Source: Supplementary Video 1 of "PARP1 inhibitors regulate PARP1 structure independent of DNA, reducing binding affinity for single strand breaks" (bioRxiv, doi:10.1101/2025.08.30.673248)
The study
The authors use atomic force microscopy (AFM) and bulk assays on purified human PARP1 and PARP2, proteins of the DNA damage response, with and without inhibitors or NAD-type compounds, to ask how these affect the proteins with and without DNA. PARP1 consists of several folded domains joined by flexible linkers.

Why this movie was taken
It is the untreated PARP1 reference, without inhibitor. Recombinant full-length protein lies on mica in liquid at room temperature and is imaged by high-speed AFM (256 x 256 pixels, 300 lines/s, so roughly 0.85 s per frame). There is no fluorescent label: colour is height above the mica, from black (low) to white (about 2.5 nm, bar at right). The file appears to be a compilation of clips (the text cites 1A to 1F); the number and order of clips are unsure. The scale bar changes between clips (40 nm in the first frame, 30 nm in the last), and the printed clock appears to restart with each clip.

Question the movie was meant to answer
What shapes do single untreated PARP1 molecules have, and does each molecule's shape change or stay the same over time?

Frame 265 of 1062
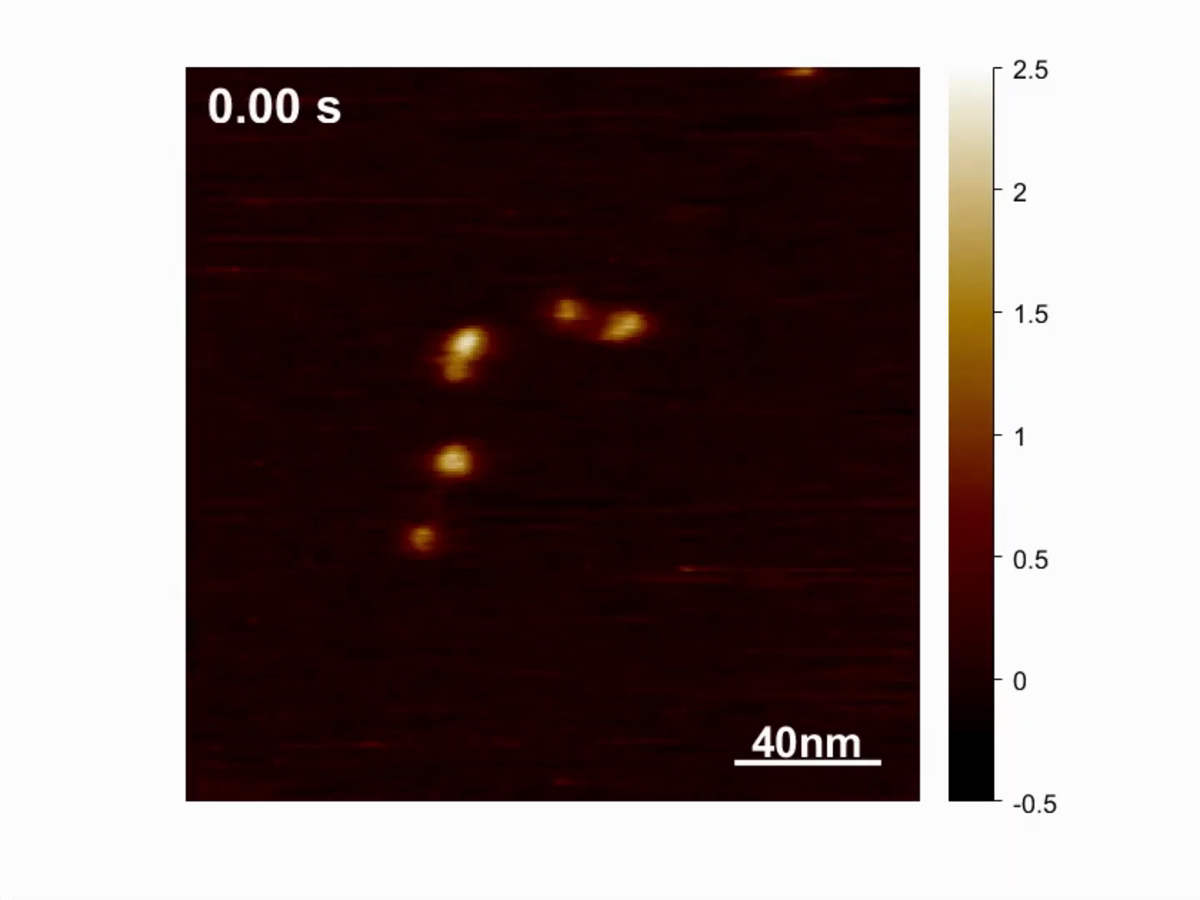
PARP1 is a DNA-break sensor built as beads on a string: three zinc-finger domains, a BRCT domain, a WGR domain and the catalytic region (helical subdomain plus ADP-ribosyl transferase), joined by flexible linkers. Other work shows that without DNA these domains are largely independent. A break makes them assemble on the DNA, which loosens the autoinhibitory helical subdomain so that NAD+ can reach the active site, where inhibitors also bind. This clip asks what arrangements the untreated protein adopts and whether one molecule switches between them; no DNA strand is visible here.

At time zero, the protein appears in several arrangements. One particle is compact, with a tall lobe (over 2 nm) fused to a lower one about 8 nm away. Another is probably a single open molecule, its two lobes roughly 16 nm apart and joined by a low bridge, as expected if domain clusters are separated by a linker. The remaining round body and smaller, lower one lie about 23 nm apart with only a very faint trace between them. They could be one stretched molecule, since a thin linker barely rises above mica, or two separate particles. Whether the lobes move together will help decide, because a single frame cannot distinguish flexible molecules from fixed, differing shapes.

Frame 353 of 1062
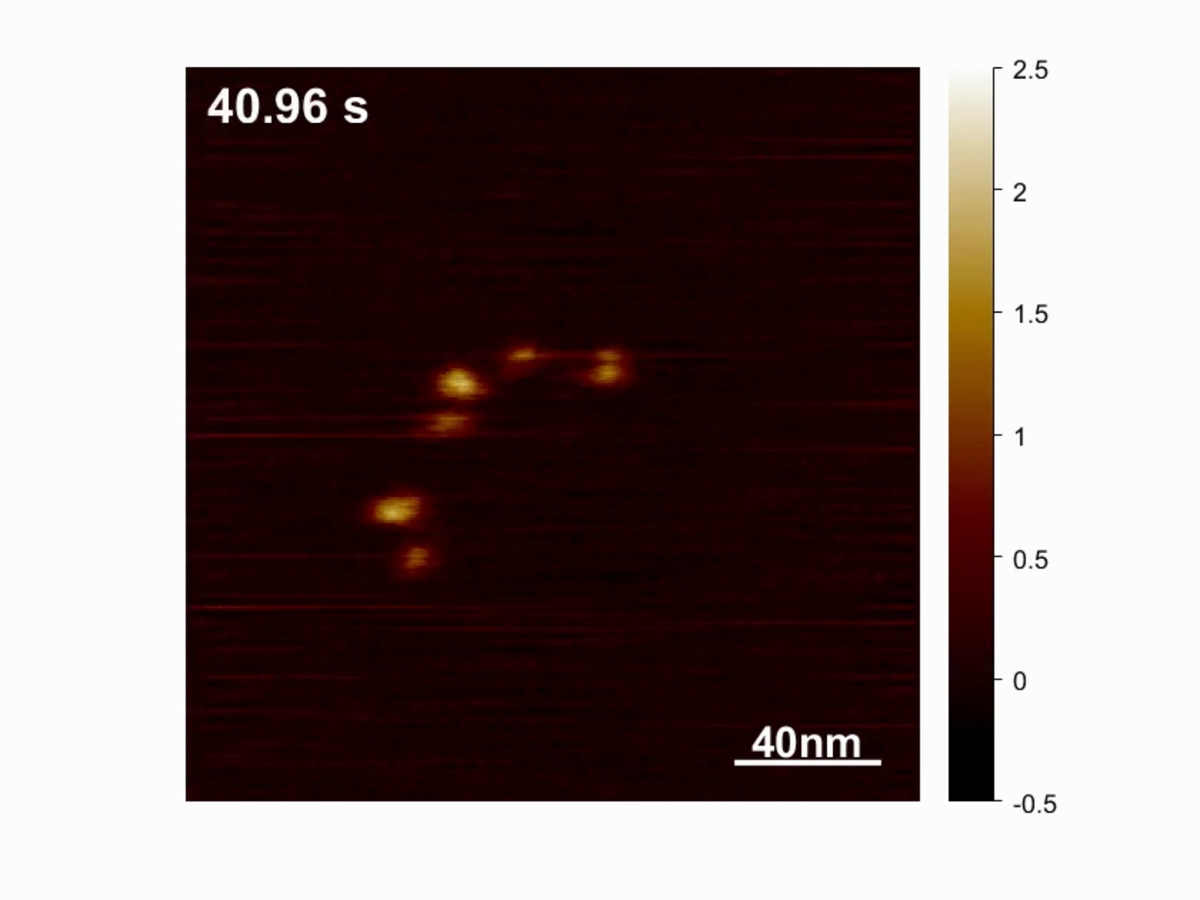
Each PARP1 changes its own arrangement here, which argues for flexible molecules rather than a mixture of fixed shapes. The doubtful pair now looks more like one molecule: its two bodies creep from about 22 nm to 18 nm by 20.5 s, then jump to about 11 nm within the next scan and reach 8–9 nm by 29 s, before parting again to about 14 nm. In that jump the taller body shifts about 15 nm, swings around the smaller one and looks broken up, so it moved while the tip was scanning it. A linker that goes slack and straightens would explain the continued partnership, though no continuous link is visible. So abrupt a step on a streaked scan could also be a tip push.

The compact molecule loosens at nearly the same moment, its lobes going from about 9 to 12 nm between 19 and 20.5 s and staying apart. The open molecule fluctuates between about 13 and 18 nm until 24 s, then stretches to about 20 nm by 32 s and 24 nm by 40 s, and one lobe resolves into two parts, perhaps separate domains. The thin line between its lobes follows the scan direction, so it is weak evidence for a linker. All three also drift together, but that shared shift cannot alter spacings within a molecule. Thermal motion is the likely driver, with tip pushing possibly contributing.

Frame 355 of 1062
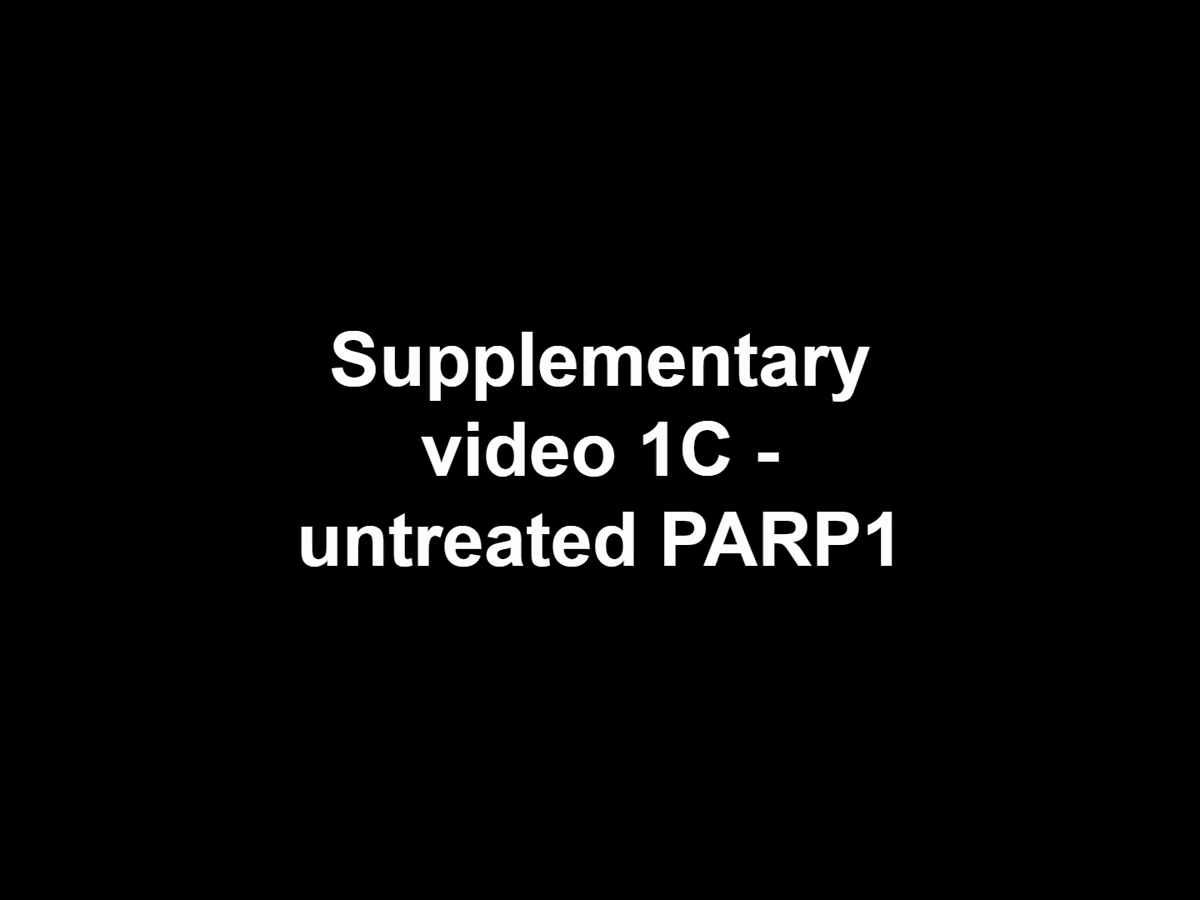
PARP1 itself shows no new behaviour here: a title card ends the clip and introduces 1C, another recording of the untreated protein. The three molecules vanish because the recording stops, not because they left the mica or came apart. When last seen at 40.96 s, they had not settled into a common shape, with lobes about 11, 14 and 24 nm apart. That spread suits domain clusters held on flexible linkers, with no DNA break to gather them into one assembly.

The next clip probably shows different molecules, so their shapes should be compared with these rather than read as a continuation. It can test whether the flexibility is general. If single molecules open and close repeatedly, thermal motion of the linkers becomes more likely. If they only spread and stay open, gradual capture of domains by the mica, or pushing by the tip, would be harder to exclude.

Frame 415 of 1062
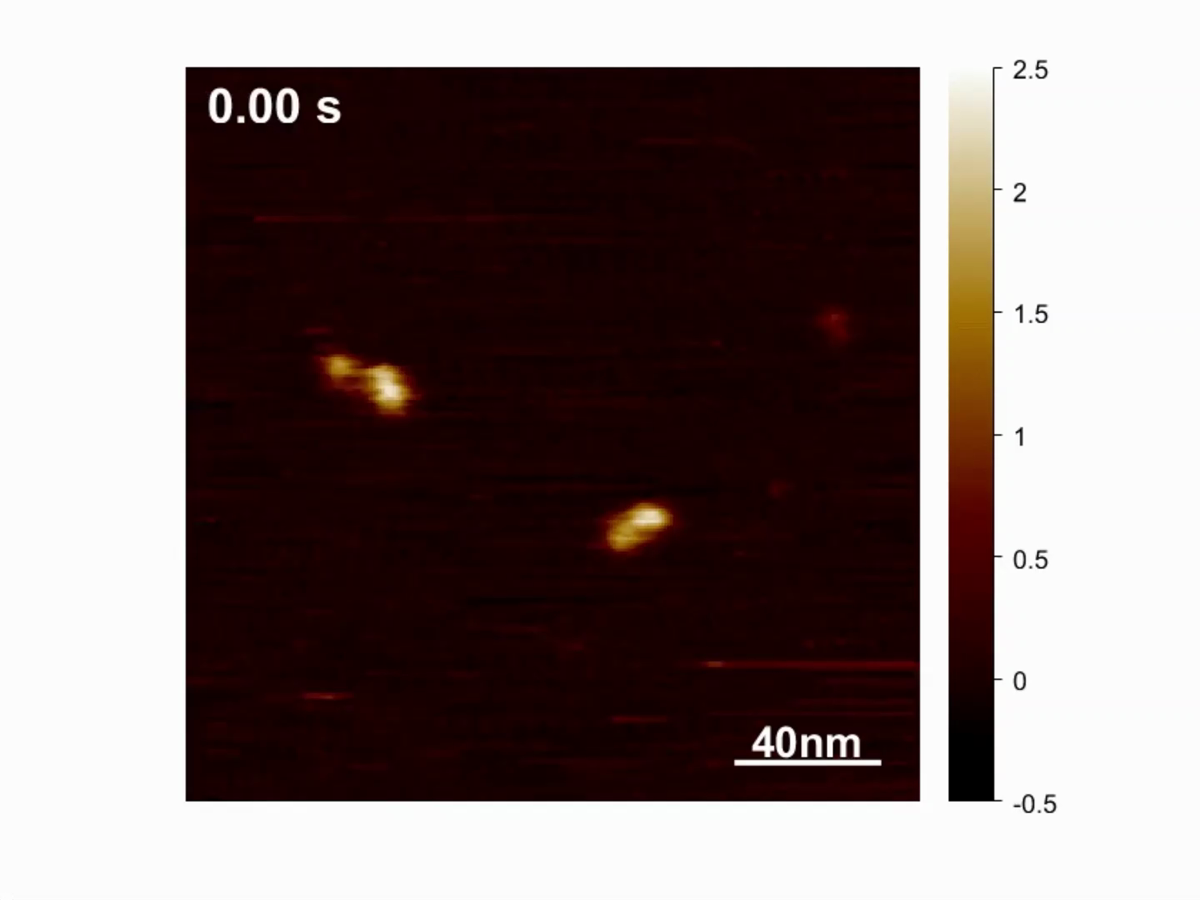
Two PARP1 particles open this new recording already in different arrangements, so the variety seen in the last clip recurs in what are probably different molecules. One is compact: a lobe above 2 nm is fused to a slightly lower one about 8–9 nm away, much like the earlier compact molecule at its start. The other is more open, its taller, elongated lobe joined to a smaller one about 14 nm away by a lower but clear bridge. That bridge crosses several scan lines at an angle, so it is better evidence of a physical connection than the earlier line along the scan direction.

Each lobe probably holds several domains, but height cannot say which. The faint particle farther off, only about 0.5 nm high, is too low for a typical folded lobe and may be a fragment or surface deposit. With the clock at zero, these are starting shapes; whether the compact one opens, or the open one closes, remains to be seen.

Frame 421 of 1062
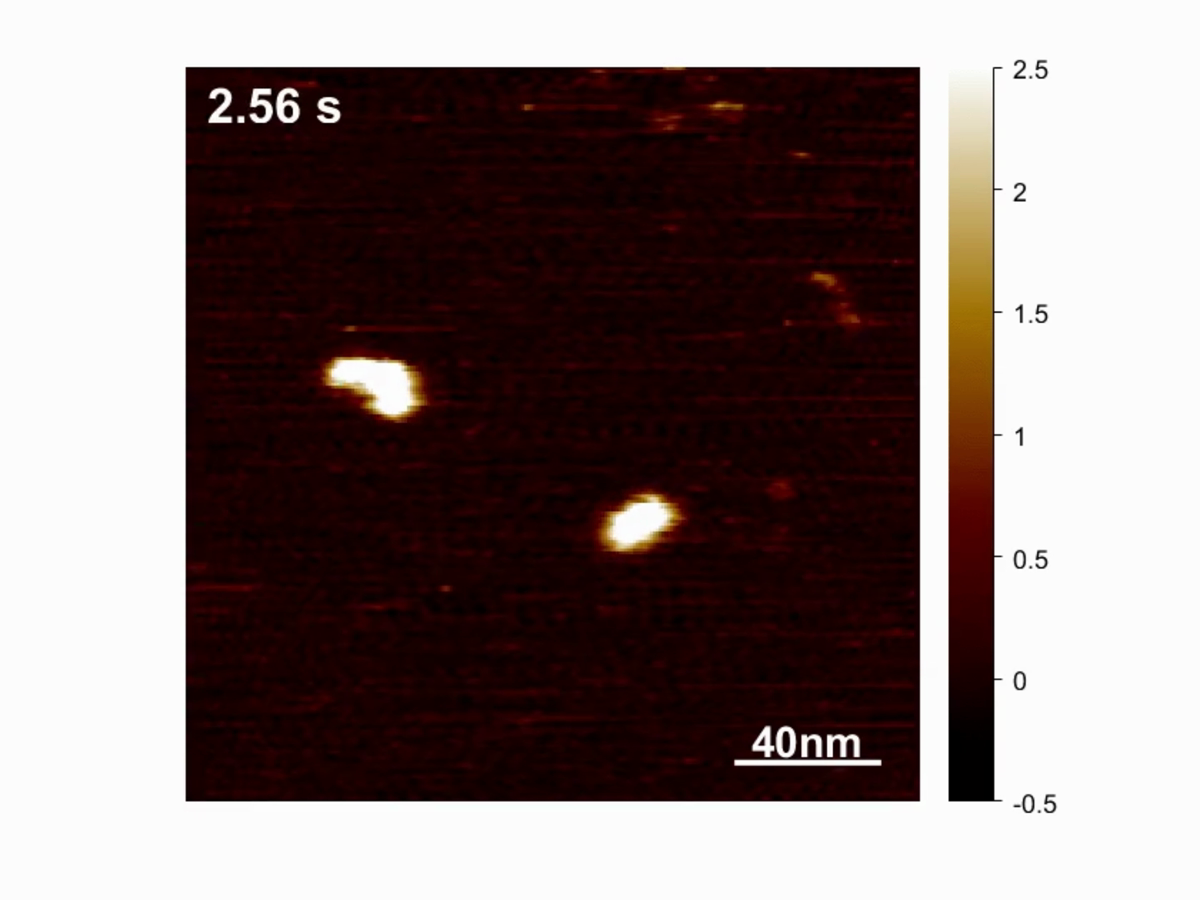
Neither PARP1 molecule has clearly opened or closed in these 2.56 s. The compact one stays a single short body with nearly the same footprint. The open one keeps both lobes joined, and its outline looks straighter at 1.28 s and more bent now. That could be a slight hinging at the linker, but the bend resembles the starting arrangement, so it is not yet a lasting change.

Both molecules exceed 2.5 nm from 1.28 s on, but the background becomes rougher at the same moment, so a changed height scale or imaging condition is likelier than both proteins swelling or gathering their domains. This saturation hides the heights of the lobes and the bridge, leaving only outlines to follow.

The faint particle turns from one spot into a broken, curved trace about 16 nm long, with two spots about 12 nm apart. This makes a fixed deposit less likely. It is either a small, weakly held fragment that moved while the tip crossed it, or a flexible one that stretched; its identity remains unknown.

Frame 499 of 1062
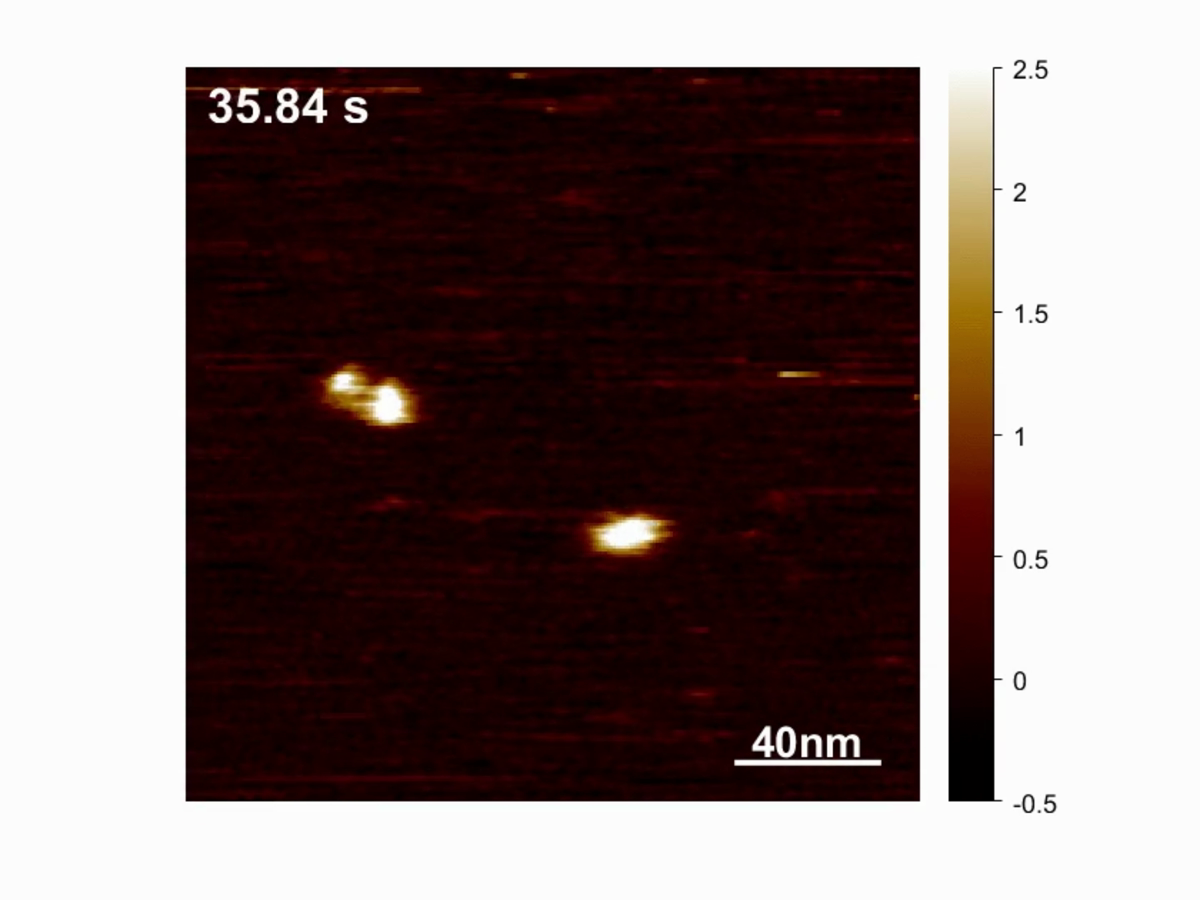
The open PARP1 closes, opens abruptly and then breathes in and out, while its compact neighbour stays closed. Its lobes draw into one body by about 8 s and stay merged to 14 s, with the smaller one at most a short protrusion. One scan later, at 15.4 s, they are 18 nm apart. They then close to about 11 nm at 19 s, part to 17 nm at 20.5 s, close to 12 nm at 23 s, part to 17–18 nm by 29 s and end near 14 nm. The bridge sinks to about 0.7–0.9 nm between 26 and 29 s and thickens again as they close. These repeated reversals favour thermal motion of domain clusters on a flexible linker over one-way spreading onto mica. Tip pushing remains possible: the smaller lobe looks streaky at 24 s, as if moving during the scan.

The molecule also becomes lower as it opens, which could mean domains spreading out of a stack. The compact one narrows and dips in height in the same scans, between about 14 and 17 s, so sharper imaging contributes and may have revealed a cleft that saturation had hidden.

The compact PARP1 turns slightly without opening, so its domains are probably packed together or better anchored. The faint particle does not stay put: it wanders about 55 nm across the mica in 9 s, remains traceable until about 22 s, and may be the similar patch seen intermittently farther on from 24 s. It is probably a small, weakly attached fragment.

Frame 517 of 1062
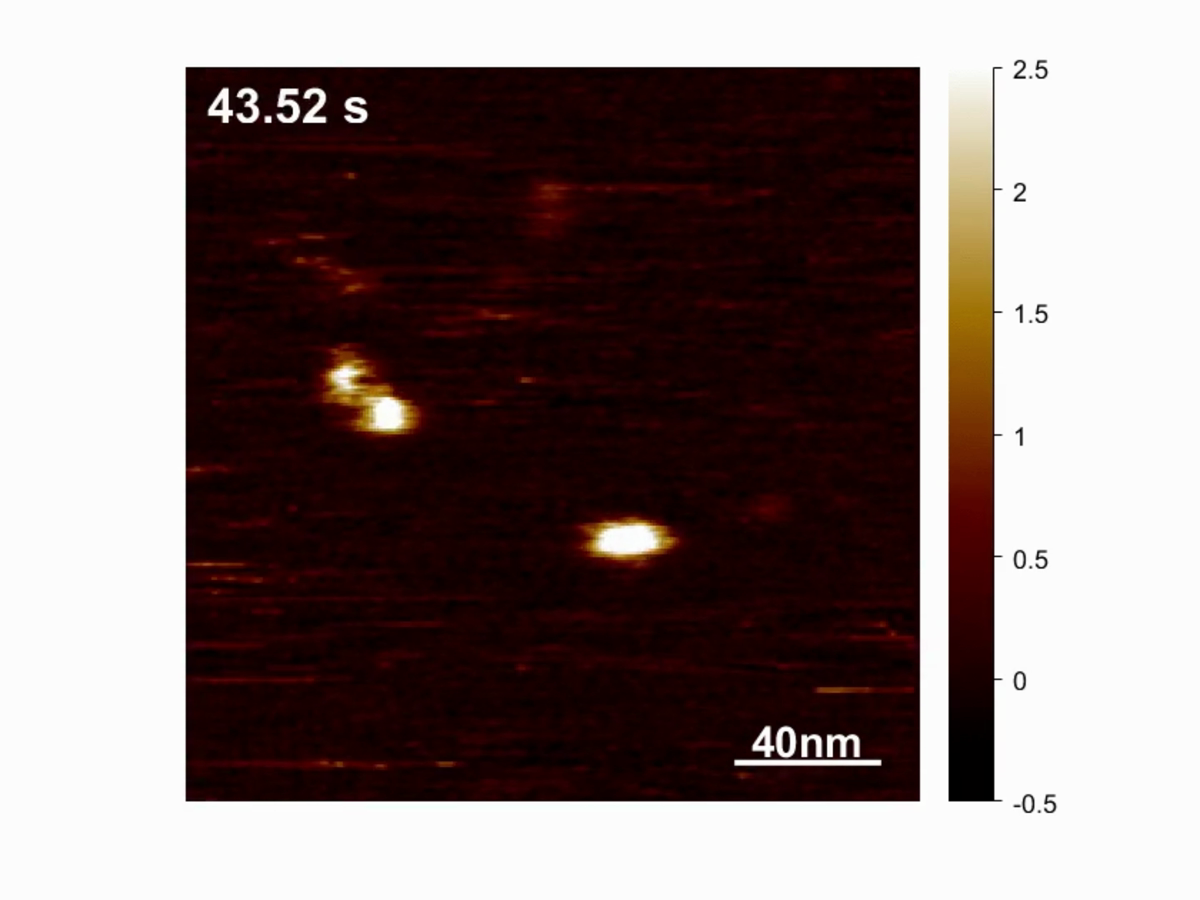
The open PARP1 stretches and partly closes again while its smaller lobe swings around the larger one, so both the spacing and the angle between its domain clusters can change. The lobes part from about 13 nm to 18 nm by 39.7 s, then return to about 15 nm by 41 s and stay there. The line joining them turns by roughly 15°, mostly between 38.4 and 41 s, and keeps its new direction. This second opening and return supports a flexible tether, with the low bridge usually visible.

The smaller lobe is also restless internally: it lengthens and becomes ragged at 39.7 s, contracts, then frays again, while the larger stays smooth. It probably holds more mobile or weakly anchored domains, although tip pushing could add to the raggedness.

The compact PARP1 turns slightly but remains one body, so the two molecules still differ in mobility under the same scan. Faint patches nearby have no visible connection to either and could be loose fragments.

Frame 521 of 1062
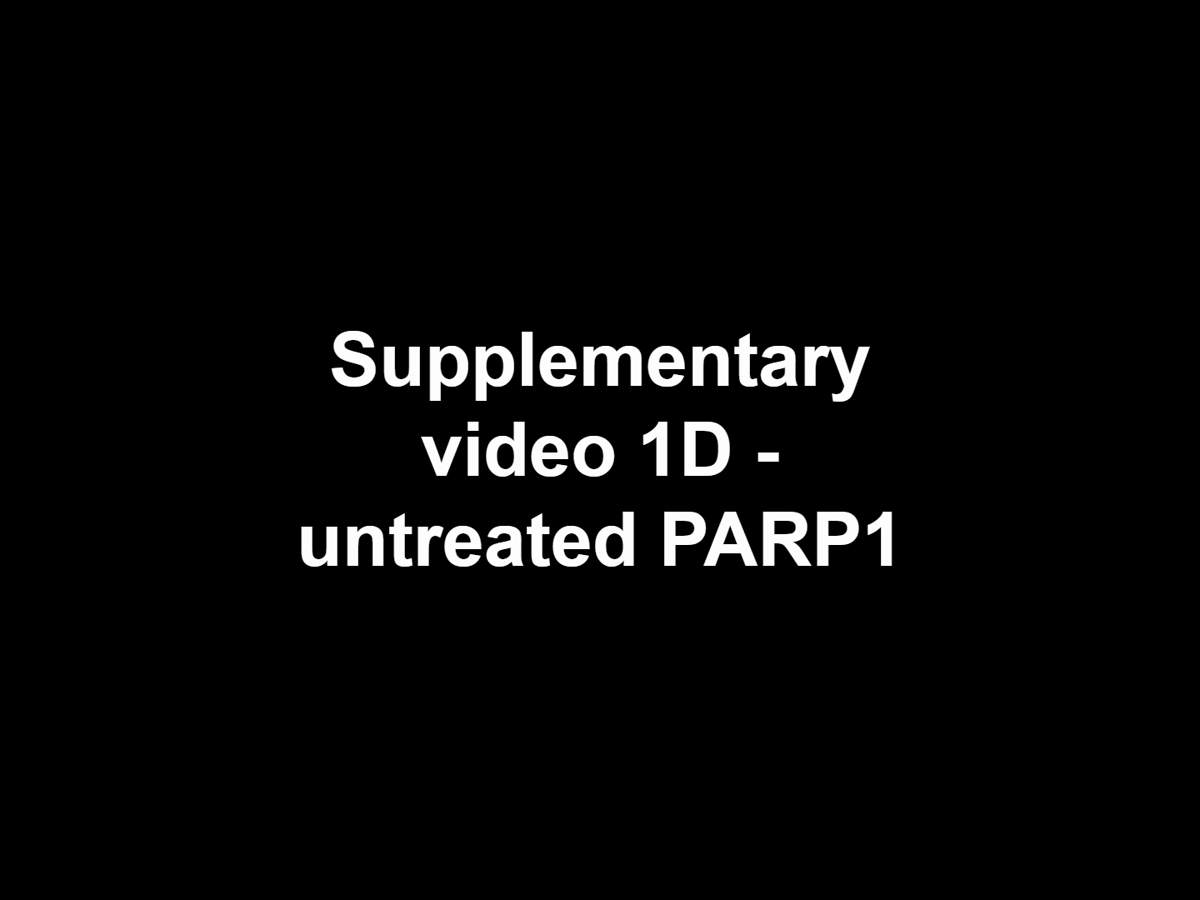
PARP1 shows no new behaviour here: clip 1C ends and a title card introduces 1D, another recording of the untreated protein. When last seen at 43.52 s, the open molecule still had its lobes about 15 nm apart with a low bridge between them, and its neighbour was still one elongated body, so neither had come apart or left the mica.

Clip 1C adds reversibility. One molecule opened and closed more than once, which one-way spreading onto mica would not produce, and which fits domain clusters held on a flexible linker with no DNA break to gather them. The neighbour's apparent stability needs caution, because its saturated height could hide small rearrangements inside a closed outline.

Clip 1D probably shows different molecules. If some switch between compact and open, the two forms are likely states of the same protein; if compact ones never open, tighter packing or stronger attachment to mica would remain possible.

